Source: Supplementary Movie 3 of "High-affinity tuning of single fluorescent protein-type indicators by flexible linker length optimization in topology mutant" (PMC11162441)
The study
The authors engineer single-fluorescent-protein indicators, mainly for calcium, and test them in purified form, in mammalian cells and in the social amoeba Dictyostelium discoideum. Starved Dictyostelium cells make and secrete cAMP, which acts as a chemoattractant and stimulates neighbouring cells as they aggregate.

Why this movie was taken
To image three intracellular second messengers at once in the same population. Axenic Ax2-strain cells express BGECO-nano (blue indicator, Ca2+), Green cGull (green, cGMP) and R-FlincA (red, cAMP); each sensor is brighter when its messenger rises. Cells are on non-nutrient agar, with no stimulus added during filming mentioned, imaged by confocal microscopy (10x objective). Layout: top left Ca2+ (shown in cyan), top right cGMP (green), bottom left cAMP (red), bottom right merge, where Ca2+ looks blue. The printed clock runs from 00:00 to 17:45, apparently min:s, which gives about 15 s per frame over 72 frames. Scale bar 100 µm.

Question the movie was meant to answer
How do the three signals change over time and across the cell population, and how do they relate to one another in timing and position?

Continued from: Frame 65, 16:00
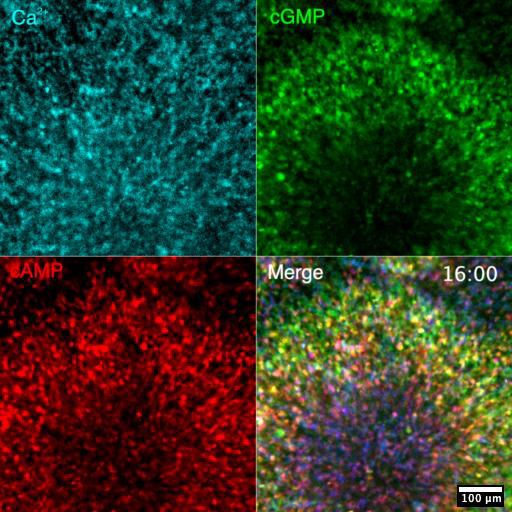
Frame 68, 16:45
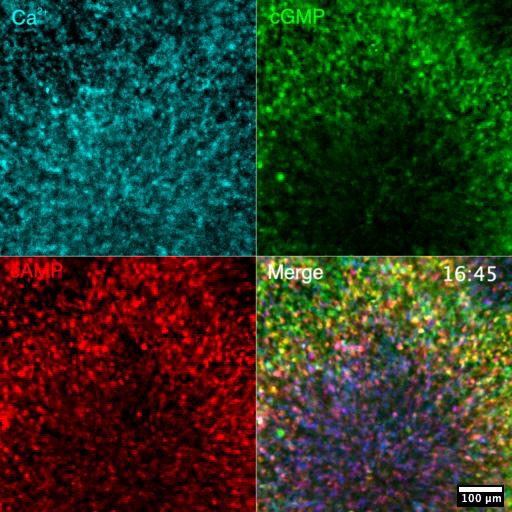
The third relay wave is recruiting nearly all the remaining quiet cells while recovery spreads behind it. Cells in the gap between the ring and the patch at the field's edge raise cGMP and cAMP over about 30 s, so the two form one active zone by 16:30-16:45, and only one far corner stays dim. The patch spreads inward and sideways from the field's edge until it meets the ring, so it is a second front, started either by excitable cells at the edge or by a wave from just outside.

Behind the front, the low-cGMP core widens by very roughly 40-50 µm toward the advancing side and the flanks. cAMP also falls through the centre, but many cells along the inner margin keep it after losing cGMP, again fitting a longer-lasting ACA response.

The centre has not refired about 5 min 15 s after the third pulse began; if the last interval of about five and three quarter minutes holds, the next is due near 17:15. Ca²⁺ rises in the newly recruited gap cells around 16:00-16:30 and by 16:45 is leaving for the last corner, ahead of cGMP.

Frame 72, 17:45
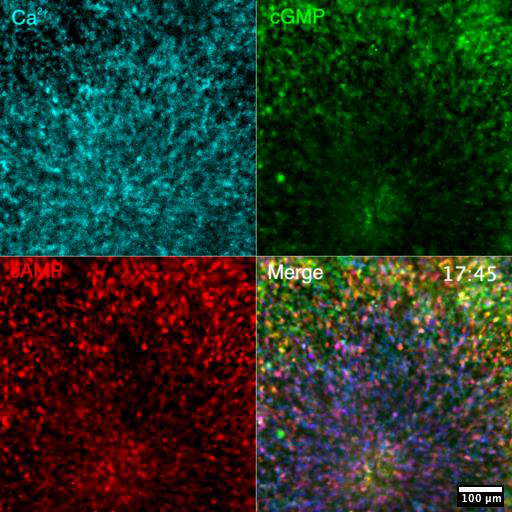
The pacemaker region fires a fourth pulse while the third wave is still finishing in the far corner. Around the bright pair, cGMP and cAMP rise faintly by 17:15, and by 17:45 both share a patch roughly 120-150 µm across. That is about 5 min 45 s after the previous firing, so these cells probably act as a regular local oscillator that recovers before each pulse. The focus now lies at the pair itself, some 35-40 µm from where the third pulse began. The rises of cGMP and cAMP still cannot be separated at 15 s sampling.

Farther out, the last quiet corner raises cGMP as most other outer cells lose it. Many of those cells keep cAMP, again fitting an ACA response that outlasts guanylyl cyclase's, though slow R-FlincA reporting remains possible. Radially streaked cells point toward the firing site, consistent with the inward steps seen as waves pass.

Ca²⁺ climbs with them at the firing site from about 17:15 and is clearly raised by 17:45; in the far corner it has already reached its maximum while cGMP is still rising. This repeats the order of every earlier wave: a short Ca²⁺ peak first, then cGMP, then cAMP.

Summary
Starved Dictyostelium cells relay cAMP. From other work, extracellular cAMP excites a cell through cAR1, and the cell then makes and secretes more cAMP, adapts and recovers. Here the population runs this cycle repeatedly without an added stimulus. A first wave is already under way at 00:00 and crosses the field by about 05:00. The same region fires again near 05:45, 11:30 and 17:15, so it probably acts as a local oscillator with a period of about 5 min 45 s, close to the roughly 6 min reported elsewhere (PMC11988041).

Each completed wave recruits cells at roughly 70-110 µm/min, so excitation travels rather than cells. Each region raises Ca²⁺ for about 50 s, cGMP for about 2 min and cAMP for about 2.5 min, then stays quiet until the next wave, as expected for adaptation and refractoriness. Elongated cells are arranged radially around the firing site. They shift inward by about 2 µm/min on average as each front reaches them and by only about 0.5 µm/min or less between fronts, so the waves probably drive stepwise chemotaxis.

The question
The movie answers this largely. All three messengers travel as repeated waves from a shared centre, through the same cells, but they last different times. Ca²⁺ is a small rise (about 20-25%) on a bright resting signal, so it is hard to see until each region is compared with its own resting level; it then forms a narrow ring at the leading edge in all three completed waves (01:00-01:45, 07:00-08:45, 12:45-14:30). Ca²⁺ reaches half its rise about 15-20 s before cGMP, peaks 30-45 s before it and falls about 90 s before it. cGMP and cAMP rise together within about 2 s, then cGMP peaks 15-30 s earlier and falls about 30 s earlier, leaving cAMP-weighted cells inside a cGMP-rich ring (01:00, 04:00, 08:15, 13:45). Two limits remain. Sensor speed could contribute to these lags, and R-FlincA binds cGMP weakly (PMC5789972), so some of the shared onset may be cross-response. First onsets are less certain than peaks at 15 s sampling. Faster imaging and sensor traces from tracked cells would help.

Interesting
1. The pacemaker becomes more focused. The first wave shows two lobes, the second starts at two spots about 130 µm apart and recovers from the same two (05:45-06:15, 08:15), and the third and fourth start at one spot near the bright pair. One spot may have become faster and captured the other, or the groups may have merged. Sure of the change, not its cause. Track sparsely labelled cells over more cycles.

2. A patch near the field's edge responds ahead of the front in all three completed waves (02:15, 09:30, 15:30). In the first two it is at nearly the same place inside the field and spreads from its own centre, so it probably acts as a secondary source. In the third it lies about 70-80 µm away, at the very edge, so an incoming wave is possible. Denser or more excitable cells could explain it. Image a wider field and map cell density.

3. cGMP takes about a minute from first rise to peak and stays up for about two minutes, whereas a sudden cAMP dose raises it within about 10 s in other work (PMC6345914). A gradually rising stimulus may prolong it, or Green cGull may report slowly. Low to moderate confidence. Compare cAMP steps and ramps in a microfluidic chamber with the same sensor.

4. After its peak, the Ca²⁺ signal dips a few per cent below rest while cGMP and cAMP are still high, then recovers. Ca²⁺ extrusion or store uptake could overshoot, or cell shape may change as cells step inward. Sure of the dip, unsure of its cause. Add a Ca²⁺-insensitive marker.

